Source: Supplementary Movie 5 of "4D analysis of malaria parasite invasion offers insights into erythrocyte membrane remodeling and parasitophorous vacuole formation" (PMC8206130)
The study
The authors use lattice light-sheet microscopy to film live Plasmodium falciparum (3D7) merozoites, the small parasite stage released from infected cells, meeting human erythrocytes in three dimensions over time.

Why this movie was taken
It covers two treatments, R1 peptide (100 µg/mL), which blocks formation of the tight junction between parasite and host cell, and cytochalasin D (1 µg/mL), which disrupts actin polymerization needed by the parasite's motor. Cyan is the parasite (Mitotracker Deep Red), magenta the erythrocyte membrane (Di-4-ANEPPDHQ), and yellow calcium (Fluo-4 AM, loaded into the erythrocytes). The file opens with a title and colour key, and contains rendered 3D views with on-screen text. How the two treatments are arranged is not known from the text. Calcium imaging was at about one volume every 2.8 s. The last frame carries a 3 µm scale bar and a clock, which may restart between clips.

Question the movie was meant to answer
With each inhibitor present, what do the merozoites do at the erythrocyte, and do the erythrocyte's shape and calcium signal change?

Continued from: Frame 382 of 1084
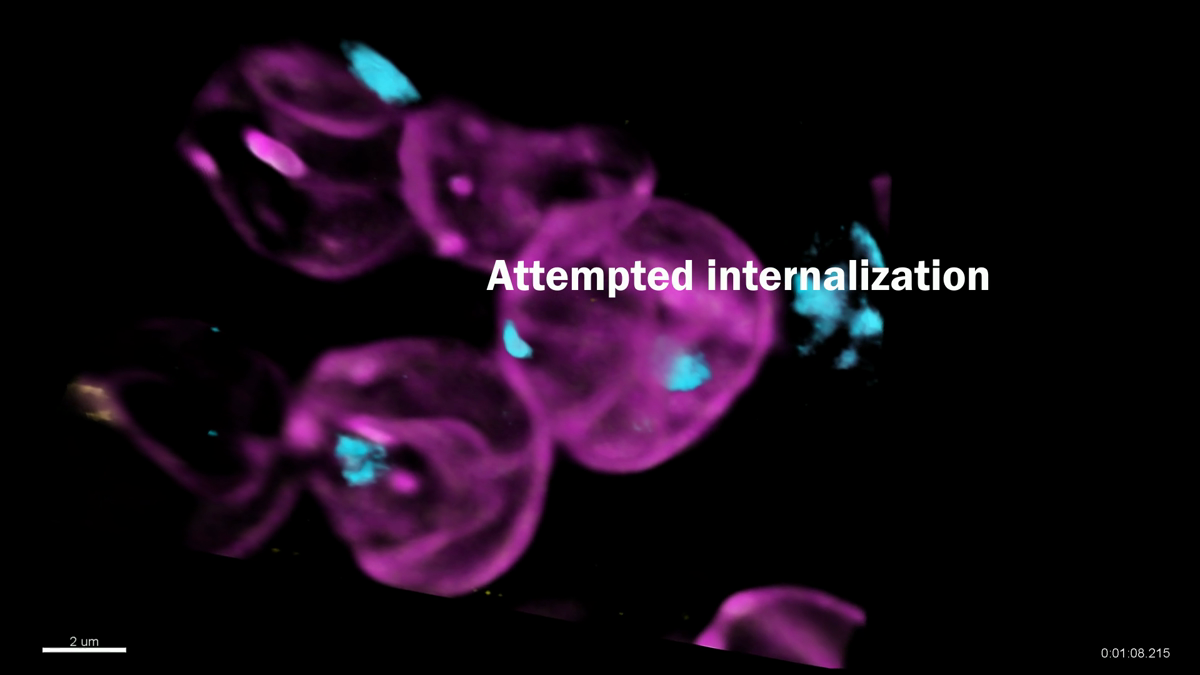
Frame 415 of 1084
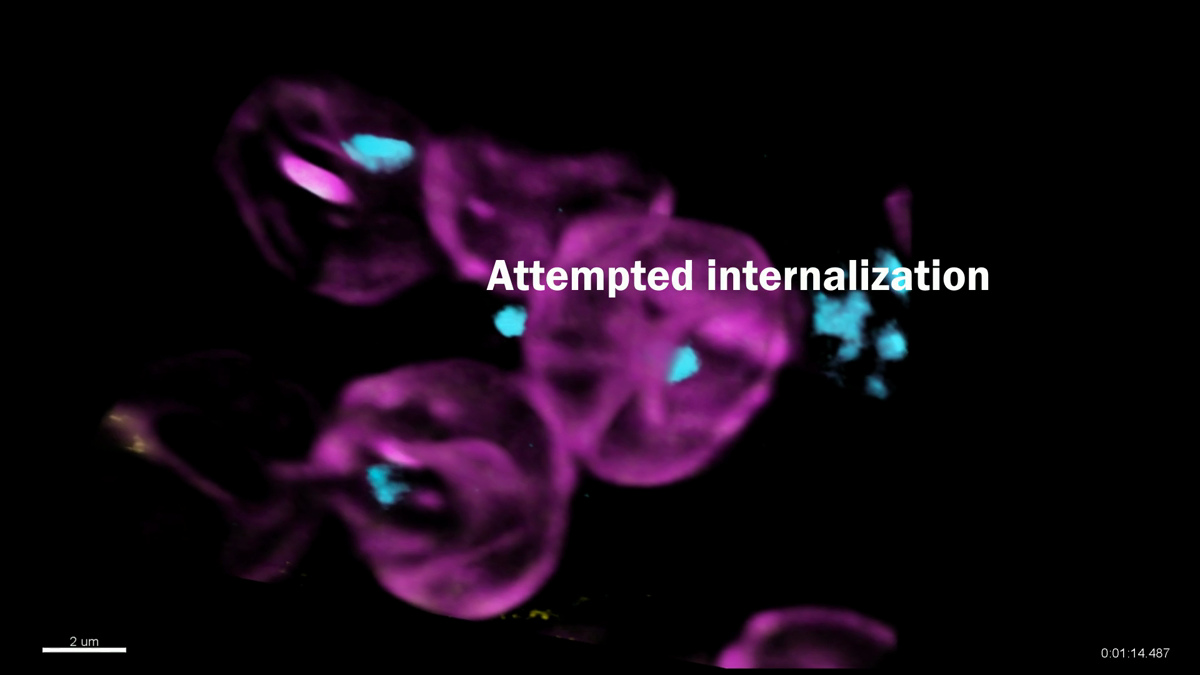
Under R1, the merozoite attempting entry stays associated with its erythrocyte, and the host membrane is still bending around it. Its Mitotracker signal remains within the host outline from 68.2 to 74.5 s without clear progress inward, and by 72.5 s it looks more compact and less veiled. In that same volume the host's folds sharpen beside the parasite and its far flank brightens in Di-4-ANEPPDHQ, probably because membrane is buckling or stacking along the view. Motor pulling or adhesive wrapping could sustain this, but neither closure nor expulsion can be seen.

A different merozoite on the opposite rim of this cell swings from lying along the membrane to pointing outward by 69.3 s, then sits just outside it at 72.5 s. This fits a weak, pivoting attachment, possibly letting go. Another merozoite shifts from the edge of a neighbouring erythrocyte to overlie it.

Fluo-4 shows no new rise at the entry site or across the host, so the deformation outlasts the detectable calcium pulse. No spikes have formed.

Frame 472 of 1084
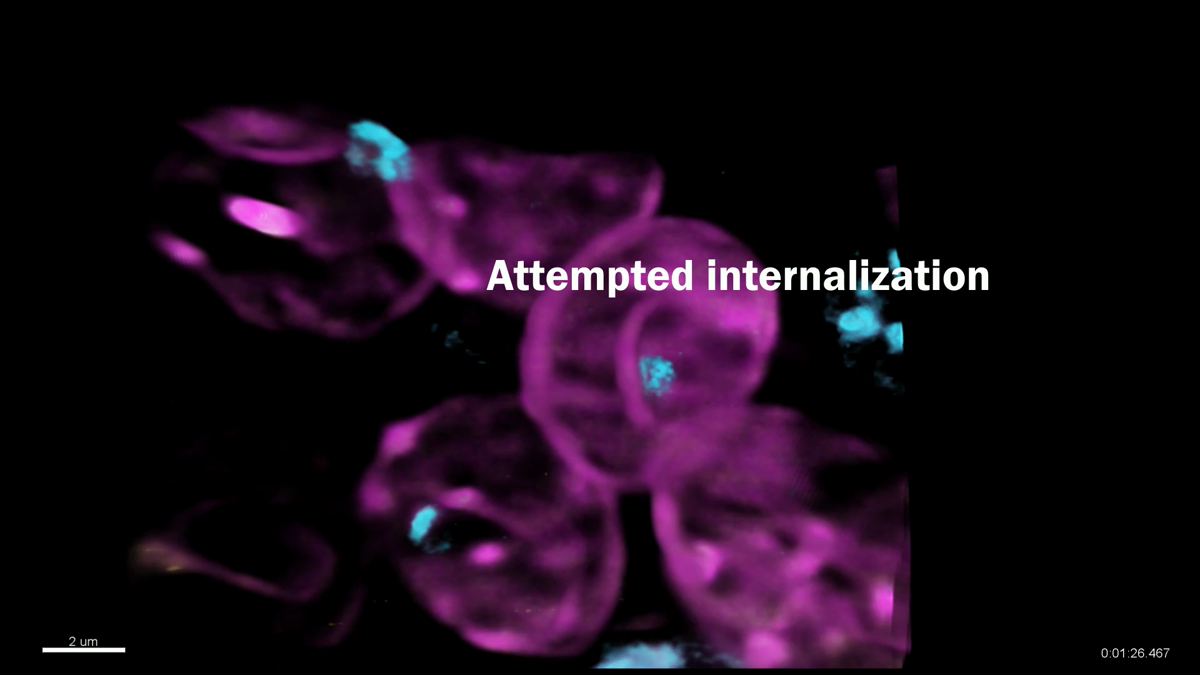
Under R1, the merozoite stays at its erythrocyte for another 12 s without completing a recognizable entry. About 22 s have passed since its signal first lay within the host outline, roughly twice the 10–11 s that normal internalization takes on average in other work (PMC4344246), so a stall is likely but not proven. From about 75 s the host's folds open into a rounder outline, leaving a curved membrane ridge beside the parasite. This could be one wall of a pocket or simply the rim of the biconcave dimple; closure is not visible. The earlier buckling was therefore at least partly reversible, or partly due to cell tilt.

The parasite's Mitotracker signal changes from rod-like to bilobed, then turns patchy by 84–86 s. Turning or movement in depth could explain this, but another merozoite also turns patchy, so weak signal is likely and need not mean injury.

The pivoting merozoite swings again, separates from the rim and nearly disappears, supporting weak attachment. Another erythrocyte drifts against the host. Fluo-4 stays low, and the host forms no spikes.

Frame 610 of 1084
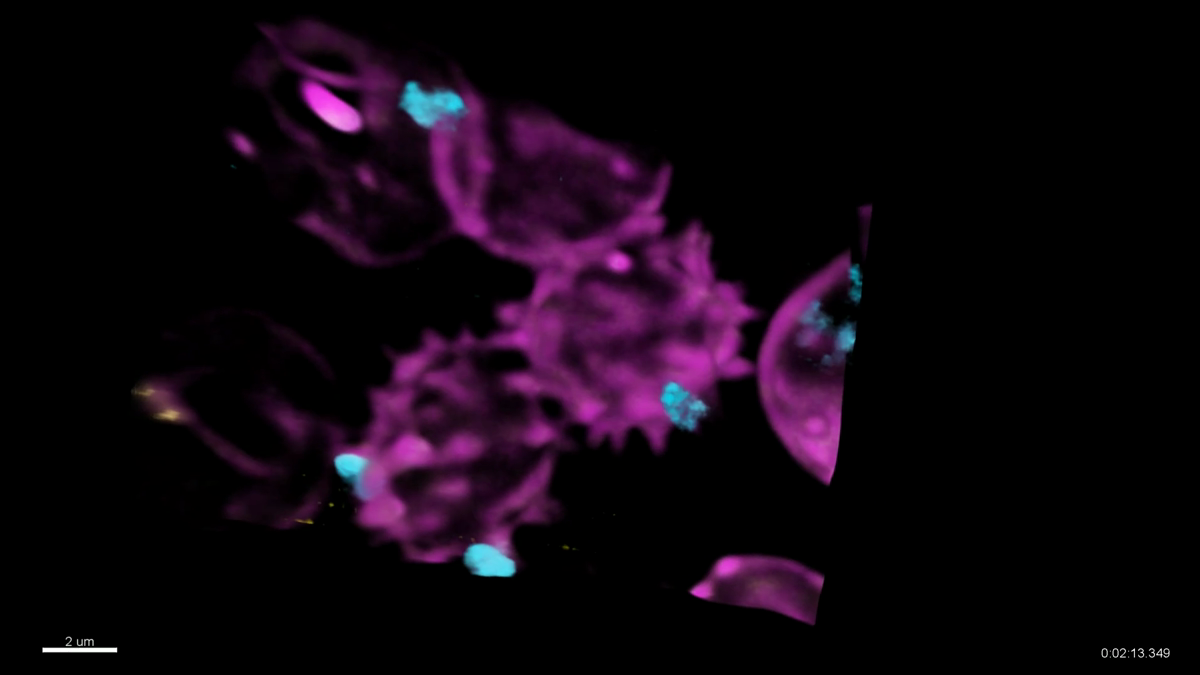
Under R1, two parasite-contacted erythrocytes crenate without an evident completed entry, so this response probably does not need a normal AMA1–RON2 junction. The neighbour adjoining the attempted-entry host folds sharply around its merozoite by about 99 s, is scalloped by 106 s and spiky by 115.6 s, although no calcium pulse was seen at its contact. The attempted-entry host folds around its merozoite, turns angular by 107 s, sprouts spikes at about 115 s and is covered by 125 s, roughly a minute after its pulse.

A visible pulse and crenation are therefore not tightly matched: the erythrocyte that showed the second Fluo-4 crescent, at 64–66 s, stays free of spikes almost 70 s later, as does the cell beside it. A short pulse could fall between volumes. In other work with R1, only 39% of contacts that triggered crenation showed the signal, and buffering calcium inside the erythrocyte did not prevent crenation (PMC4344246). Secreted rhoptry material in the outer leaflet is thus the likelier cause, though not seen here; no cell-wide Fluo-4 rise appears. The smooth cells also argue against a general medium or light effect.

The attempting merozoite ends at the spiky rim, bright and unveiled, so its pocket probably opened without sealing. The neighbour's merozoite also appears at the rim, with another beside it. Both hosts remain spiky at 133 s.

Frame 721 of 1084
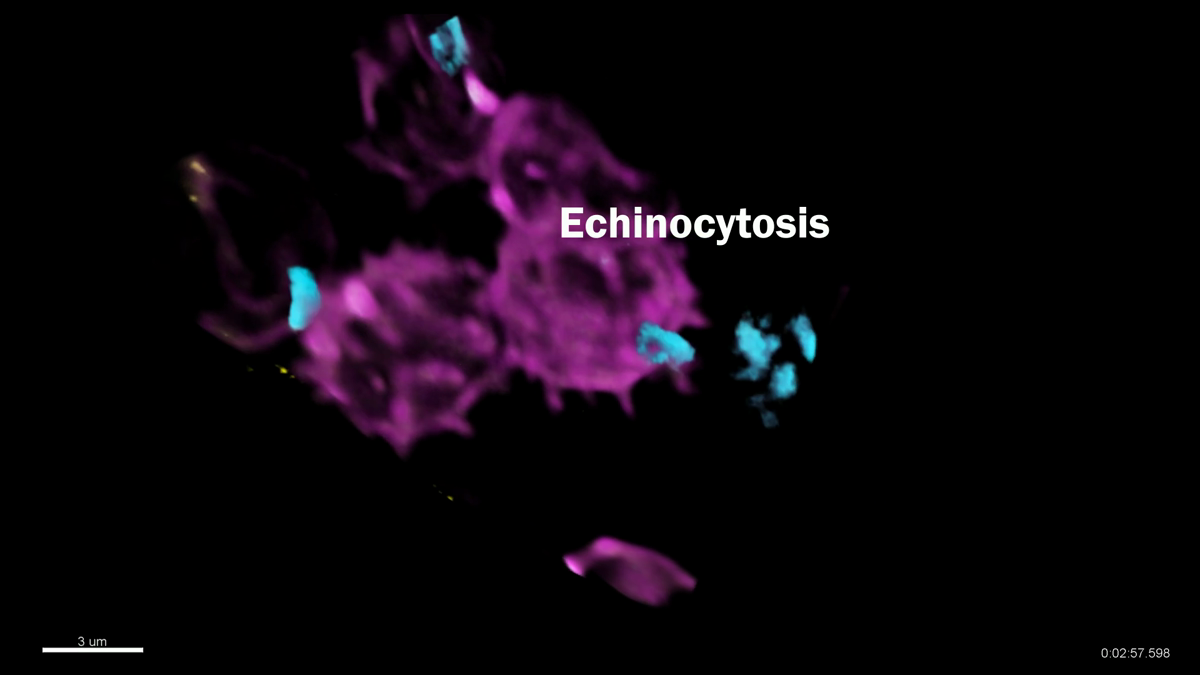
Under R1, both crenated erythrocytes hold their spikes from 133 to 178 s, about a minute after spiking began, while a merozoite stays at each rim without visible entry. Echinocytosis, as the caption names it, therefore far outlasts any local Fluo-4 pulse. Continued calcium elevation seems unnecessary to maintain it, and no cell-wide rise appears. In other work, erythrocytes recover 5–10 min after a normal entry but often stay spiky for 30 min under R1, perhaps because rhoptry contents spread into the outer leaflet (PMC4344246); this clip is too short to tell.

A third erythrocyte now starts to crenate. The cell that showed the second Fluo-4 crescent puckers from about 145 s and has small points along its margin by 160 s, roughly 80–95 s after that pulse, while its merozoite remains attached. Its reaction was slow rather than absent. The cell beside it stays free of spikes, though a merozoite briefly overlies it near 170 s.

The spikes on the first two cells look somewhat fewer and coarser late on, perhaps an early relaxation, though the changing view could produce this. Their merozoites pivot and change outline but keep their places, suggesting adhesion that survives without a completed junction. The erythrocyte beside the Mitotracker cluster is lost at the volume edge, so this is not evidence of lysis.

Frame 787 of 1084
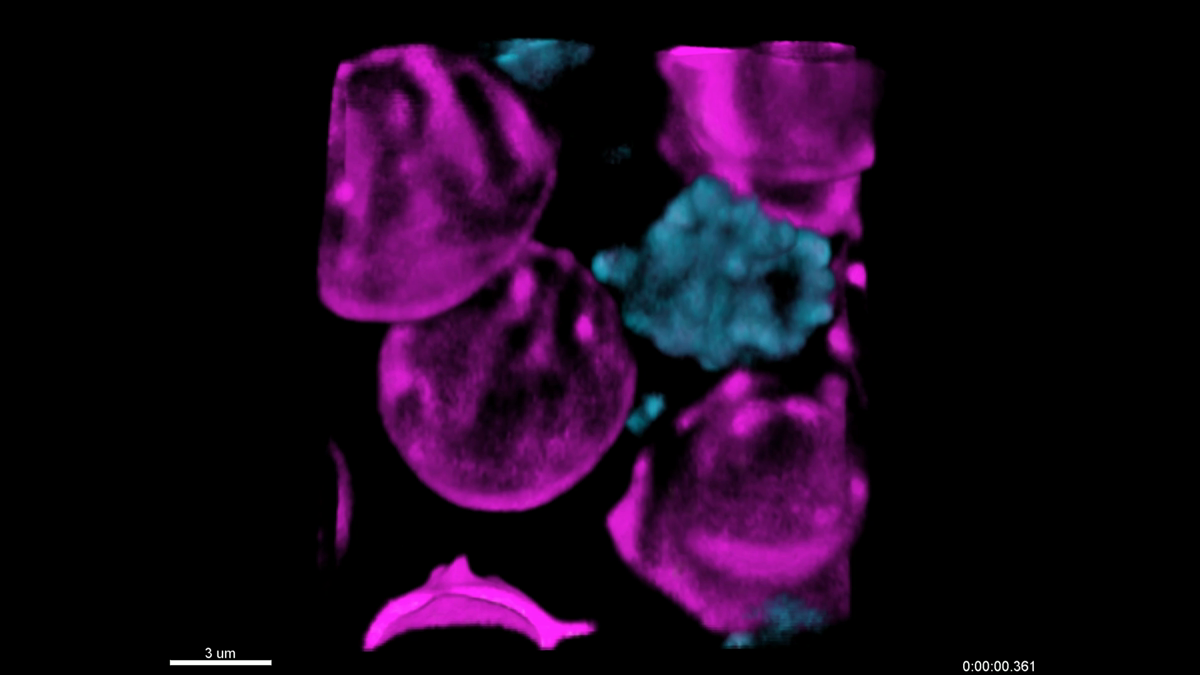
The movie has moved to different cells under cytochalasin D, which the caption between the clips names as blocking the acto-myosin motor, and the clock has restarted. Merozoites here could still secrete and form a junction but would lack actin filaments for their motor. Among the erythrocytes lies a knobbly Mitotracker mass about 6 µm across, the size of a mature schizont, with bumps about the width of single merozoites. It is probably a parasite at the end of its division cycle, or its just-released, still clumped brood. The dark gap may be space between merozoites or unstained residual material. The lack of a Di-4-ANEPPDHQ rim does not prove rupture, since the infected cell may not have been stained.

A separate, two-lobed Mitotracker body, smaller than the bumps of the mass, touches or nearly touches the rim of a smooth, round erythrocyte; it may be a weakly stained merozoite or a fragment of one. Another body projects from the mass toward the same cell, with no denting there. Fluo-4 shows no visible signal. A neighbouring erythrocyte is already angular, so later points on it need not reflect new crenation; straight cut edges only mark the volume boundary.

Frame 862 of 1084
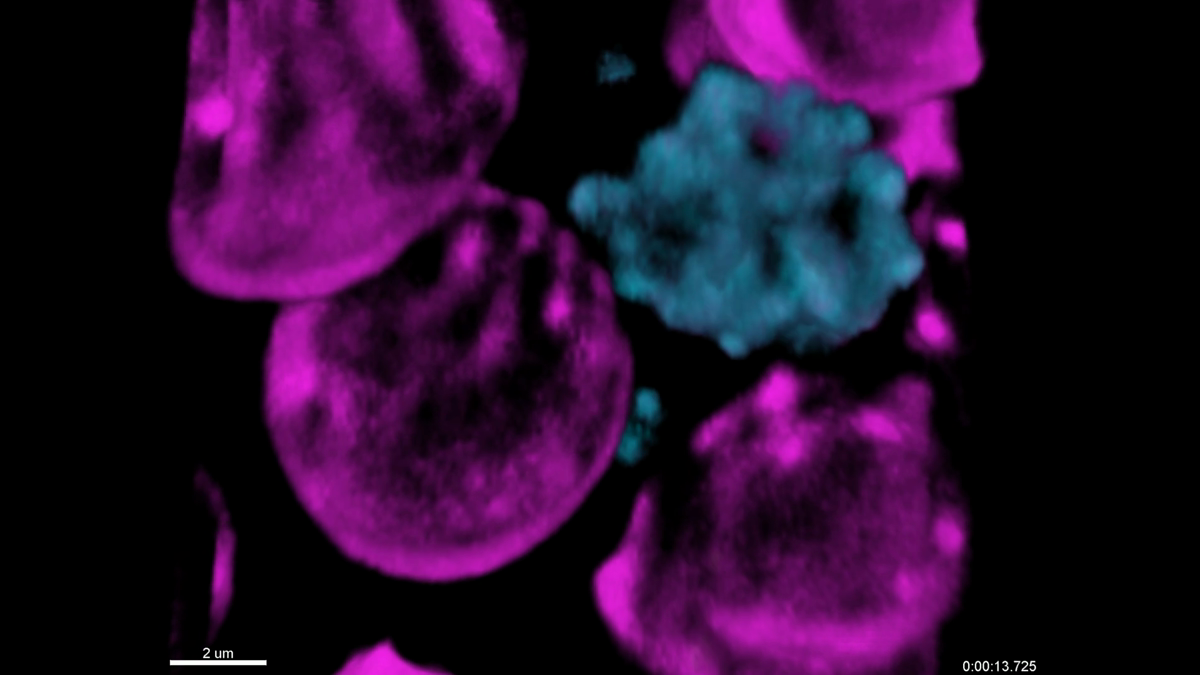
Under cytochalasin D, the small two-lobed body holds its place at the round erythrocyte for 13 s without visibly denting it. It pivots from slanting outward to lying more along the rim, with its lower end apparently in contact. That fits adhesion with passive swinging, and a pivot needs no actin motor. Each lobe is only about 0.5 by 0.7 µm, small for a merozoite, so a weakly stained parasite or a fragment are both possible, and the lack of denting says little about what the drug does.

The host outline stays smooth and, allowing for the zoom, about 7.6 µm across, so it has neither swollen nor crenated. Its inner folds only flicker, and Fluo-4 shows no rise. This is too short to call deformation absent, since the contact may never have progressed past attachment.

The brood stays clumped and about 7 µm wide including its side bud. Its dark gap fades and others open, one showing membrane dye, so these are probably spaces between merozoites. The already angular neighbour is essentially unchanged.

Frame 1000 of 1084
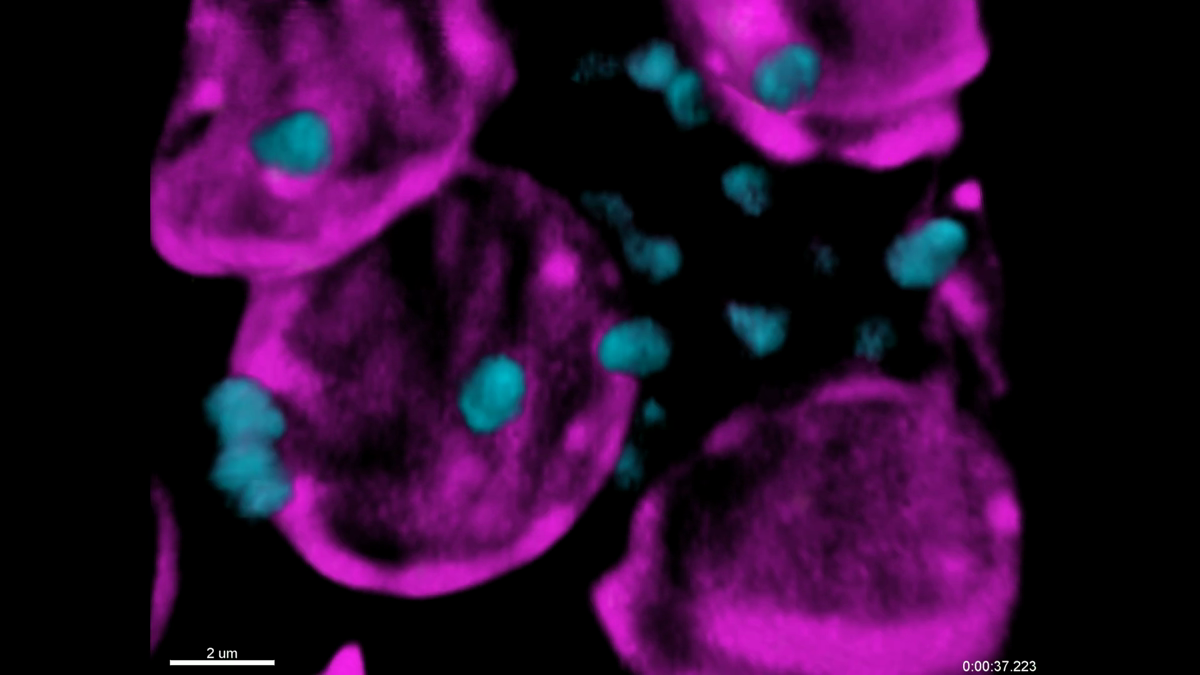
The brood bursts apart, so merozoites can disperse under cytochalasin D. The mass loosens into countable merozoites by 18 s and is scattered over several erythrocytes by 22 s. Its sudden scatter suggests the brood was still enclosed earlier. In other work, pressure and rupture of the surrounding membranes drive dispersal, so the parasite's motor is not needed.

Several newcomers, each about 1–2 µm long, line the rim of the round erythrocyte by 26 s, and a bright fold of host membrane appears just inside them. At 27.1 s a compact Fluo-4 spot, roughly 0.7 µm across, sits between one of them and the membrane. It fades steeply within about a second, then lingers faintly at the contact until about 33.5 s, with no cell-wide rise. This resembles the R1 pulse, so apical engagement probably still occurs without motor force, by host entry or a local leak. In other work too, cytochalasin D-treated merozoites reorient and give this signal at the contact (PMC4344246).

The likely same merozoite straddles the rim at 37 s, but overlap in this view does not show entry. The host margin is briefly uneven from about 28 to 31 s, then smoother, without spikes; collisions or adhesion could explain this. Two merozoites remain at its opposite rim, while many others drift off.

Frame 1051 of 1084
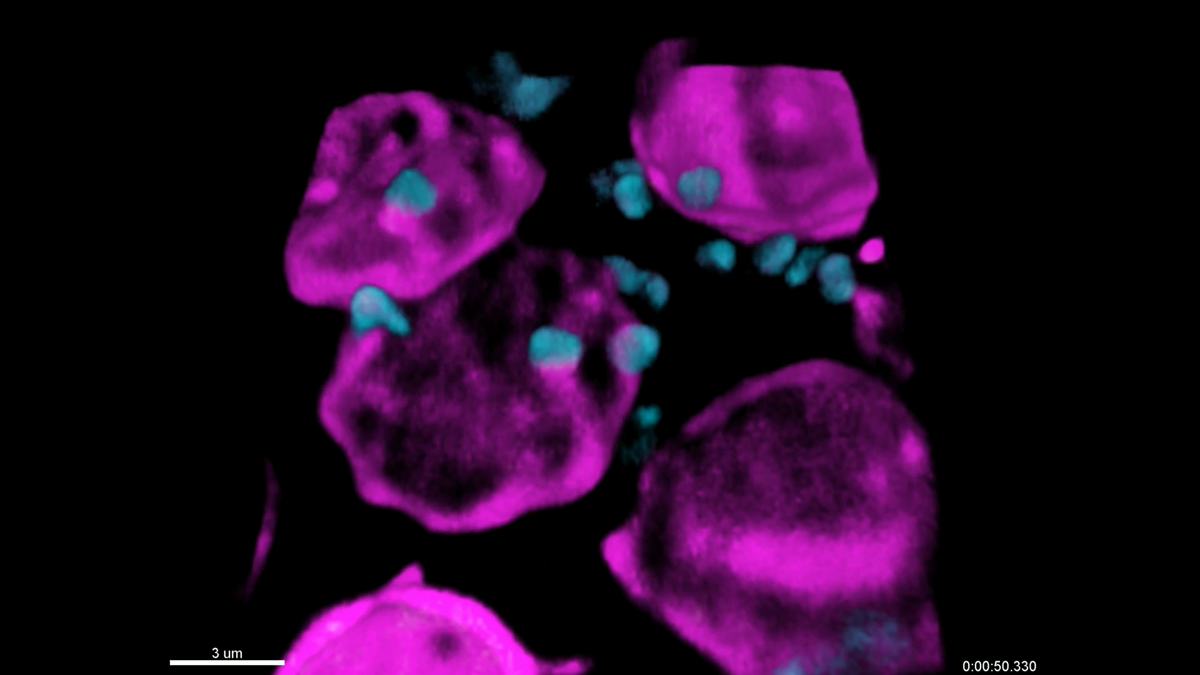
Under cytochalasin D, the round erythrocyte begins to crenate while the merozoite linked to the calcium pulse stays at its rim, so this response probably does not need the parasite's actin motor. Other work agrees: cytochalasin D-treated merozoites trigger crenation without invading, in about the usual time after contact (PMC4344246). The host's margin is smooth until about 47 s, uneven by 48.8 s and broadly scalloped by 50 s, roughly 20 s after the Fluo-4 pulse. The scallops lie far from the attached parasites, which favours a cell-wide shift in lipid or water balance over local pulling. No new Fluo-4 rise is visible, and secreted material remains a possible cause.

The rim merozoite has made no clear inward progress in 13 s, consistent with a stalled entry, though a junction cannot be seen. Another merozoite still overlies the host, with Di-4-ANEPPDHQ bright beside it by 50 s; this may be a membrane fold. The pair at the opposite rim was gone by 39 s, suggesting weak attachment. A newcomer arrives near 45 s, wanders over the neighbouring erythrocyte and by 50 s lies in the cleft between the two cells.

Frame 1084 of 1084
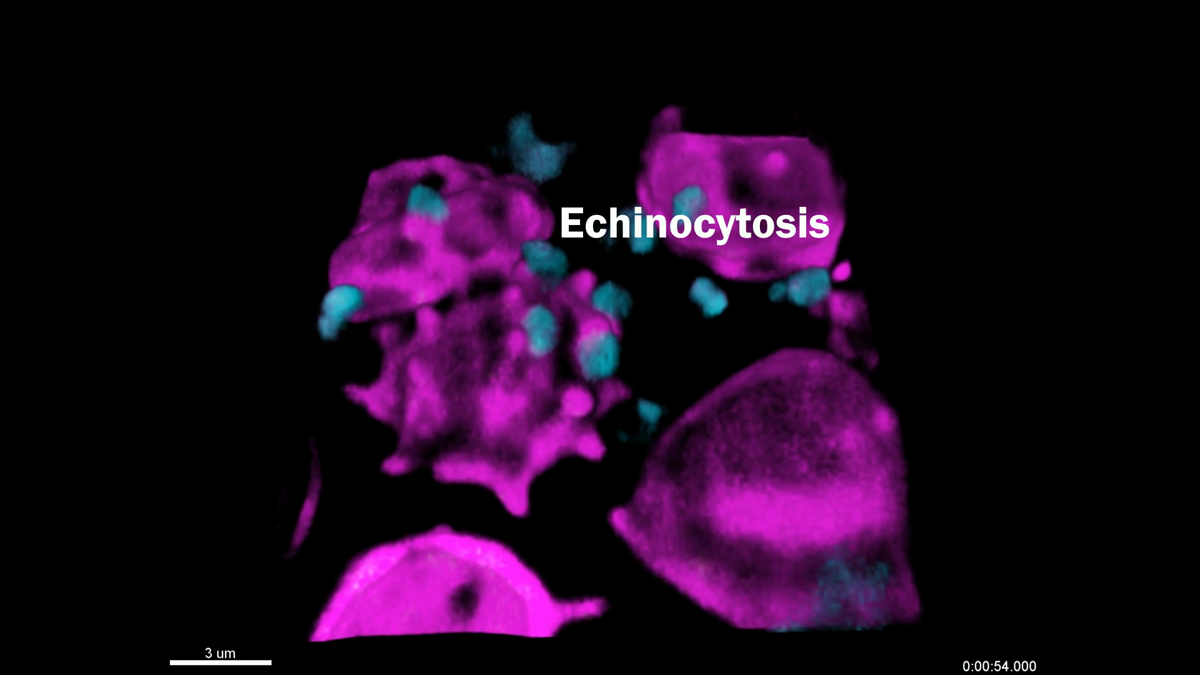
Under cytochalasin D, the round erythrocyte completes its crenation, passing from broad scallops at 50.3 s to pointed folds by 53 s and tapered spikes at 54 s, about 27 s after the Fluo-4 pulse. Such a fast finish suggests a threshold: slow lipid or water imbalance strains the membrane and spectrin network until it buckles everywhere. The cell body narrows between spikes as membrane is drawn outward, but volume loss cannot be measured here.

The pulse-linked merozoite and the overlying one keep their places without evident entry, while the newcomer in the cleft shifts to the neighbour's outer edge. That neighbour looks lumpier, perhaps starting to crenate; other erythrocytes barely change, and no cell-wide Fluo-4 rise appears.

Across both treatments, a brief contact calcium signal and later echinocytosis occur without evident entry, so neither probably needs a normal junction or motor force. Deep denting was clear only under R1, hinting that it needs the motor. That agrees with other work in which cytochalasin D left most hosts weakly deformed or undeformed while R1 did not change deformation (PMC4344246), though these are few cells. The clip ends before any recovery.

